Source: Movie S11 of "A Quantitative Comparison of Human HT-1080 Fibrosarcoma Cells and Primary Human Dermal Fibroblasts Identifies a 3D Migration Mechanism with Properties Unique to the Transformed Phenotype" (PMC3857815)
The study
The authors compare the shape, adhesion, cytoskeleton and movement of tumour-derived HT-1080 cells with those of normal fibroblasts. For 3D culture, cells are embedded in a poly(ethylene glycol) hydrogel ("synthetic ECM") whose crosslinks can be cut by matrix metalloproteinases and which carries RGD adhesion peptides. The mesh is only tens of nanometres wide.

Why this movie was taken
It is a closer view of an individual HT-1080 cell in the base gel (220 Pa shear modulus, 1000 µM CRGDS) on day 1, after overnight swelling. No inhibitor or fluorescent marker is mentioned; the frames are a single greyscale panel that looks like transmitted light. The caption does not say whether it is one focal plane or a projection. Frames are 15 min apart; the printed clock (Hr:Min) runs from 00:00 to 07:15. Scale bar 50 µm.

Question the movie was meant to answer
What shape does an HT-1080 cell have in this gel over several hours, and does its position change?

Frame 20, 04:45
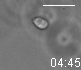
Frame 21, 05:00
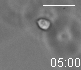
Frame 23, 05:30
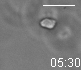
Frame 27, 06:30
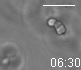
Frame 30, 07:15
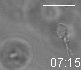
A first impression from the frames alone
A thin, forked, beaded process whose base is in place before the cell body reaches it. Seen: at 07:15 a fine process at least 30 µm long, uneven in thickness, with a small side branch near its base and a distal fork, extends from the leading end. A stub is clear at 07:00, a faint nub at 06:45 and possibly a faint patch near the same place at 06:30, while the cell front was still short of it. The base stays put as the body closes on it. Inference: the cell may advance along an anchored probing process that is mostly out of the focal plane, or it may have met the process of the neighbour whose haze lies beside it. Either case is unexpected for a cell described as compact: hidden pathfinding processes, or contact with another cell's process.

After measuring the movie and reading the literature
Forked strand at a rounded tumour cell's front
In one cell, in the last frame of one movie, a thin forked strand at least 30 micrometres long appears at the front of a rounded tumour cell in a gel; who made it and when is unknown, and similar forked processes on the same cell type are shown elsewhere in the paper.

What cannot be tested comes first. No marker assigns the strand to a cell, no z-stack dates it, and the movie ends when it appears. Whether it guides the cell is unknown. Against the first reader's account, the gap from cell rim to strand base is 4.9, 6.2 and 4.9 µm at 06:45, 07:00 and 07:15, with no net closing. The only clear advance came one frame earlier, when the base could not be told from haze.

What is seen is one strand, on one cell, complete in 1 of 30 frames. At 07:15 it is at least 31 µm long, forked, and runs from the advancing end. It is real: about 20 grey levels in its middle, against at most 2.6 for the same path shifted into background. Its base is clear at 07:00 and faint at 06:45.

When it formed is open. The strand appears in the frame in which the cell's own contrast changes, so the focal state changed. A blurred streak on the same line may exist from about 05:15, above threshold in 8 of 8 frames with one filter but 6 of 8 with another, and it merges with the neighbour's haze. Rapid growth remains possible: a rough outline of a Movie S3 cell gave front steps of 3-10 µm per 10 min, not far below the roughly 13 needed here.

I favour an ordinary leading process of this cell, partly hidden by focus, at about 45%. In the same gel, Movie S3 shows forked beaded leading processes of 18-19 µm, and Figures S6A and 1G show forked processes on stained HT-1080s. The other rounded-cell movie, S12, shows no long thin process in 22 of 22 frames, so rounded cells need not carry one. A trail from another cell is the main rival: Figure 6B shows a rounded HT-1080 with a long beaded integrin strand. A neighbour's process, or new growth, each remain at about 15%.

The paper shows only this cell's first ten frames in Figure 6A and cites the movie for cells lacking visible protrusions, so this event is not reported, but its kind is. Elsewhere, long pulling protrusions and cancer cells guided by fibroblast tracks are published. What is left as new is narrow: this one cell, an example of the protrusion-free type, has a fine forked strand at its front in the last frame.

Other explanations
1. Membrane or integrin trail left by another HT-1080 and reached by this cell (about 22%). FOR: Fig. 6B shows a rounded HT-1080 with a long beaded beta1-integrin strand and a side strand; Fig. S4C shows integrin lines beside a cell; the neighbour lay over the same xy position, elongated near the same axis at frames 7-8. AGAINST: trails are not shown to be visible in transmitted light; the neighbour's depth is unknown.

2. Live process of the out-of-focus neighbour (about 15%). FOR: its haze lies a few px from the base, and the earlier blur is continuous with it; Fig. S7D-E shows thin strands joining two HT-1080s. AGAINST: the strand is sharp while the neighbour is not.

3. Fast new growth by this cell after 07:00 (about 15%, raised after). FOR: fork undetected in frame 29; S3 front steps up to about 10 µm per 10 min; Fig. S6U shows a thin spike appearing within minutes, in a different gel. AGAINST: coincident focus change; weak middle-segment signal already in frame 29.

4. Polymer strand or debris (about 3%). AGAINST: nanometre mesh without fibres (background); the stub sits at the cell front.

Noise or a spliced frame is excluded for frame 30.

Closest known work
Nearest: PMC3857815 (the source, opened). Same: forked leading processes (S6A, 1G, S3) and beaded integrin strands (6B, S4C) on HT-1080s in the same kind of gel. Left as new: only that this cell, used as an example without visible protrusions, has such a strand at its front at 07:15.

PMC10605924 (opened). Same: slender cancer-cell protrusions of about 30-100 µm, some bifurcated, that pull the cell body. Differs: spheroids crossing basement membrane into collagen; it says single migrating cells lack them; extension averages 25 µm/h.

PMC10431708 (opened). Same: branched, sometimes pearled membranous tracks guide cancer cells. Differs: fibroblast tracks on glass or in collagen, beta5 integrin.

PMC6342997 (opened at matching passages). Same: cancer cells move along another cell's protrusions. Differs: fibroblast co-culture in collagen.

PMC9091308 (abstract opening only): vesicle-rich trails in coordinated migration. PMC9786993 (abstract only): migrasomes on retraction fibres.

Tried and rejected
Shifted-path null: strand far above background in frame 30. First template correlation (0.4-0.57) had an unmatched null and haze contamination; with a matched null it fell to 0.2-0.37 for the two narrower filters. Blurred strands injected into real frames show that a defocused strand cannot be excluded earlier. Lower-left neighbour's ring as a focus gauge: unusable, as that cell is moving. Base-to-front gap: no net closing over frames 28-30. Automatic S3 tip tracking: failed from frame 26; frames 20-25 gave 3-10 µm per 10 min, which weakened my earlier argument against rapid growth. S12 control: 0 of 22 frames with a long thin process. Searches for the same case returned, for this cell and gel, only the source paper.

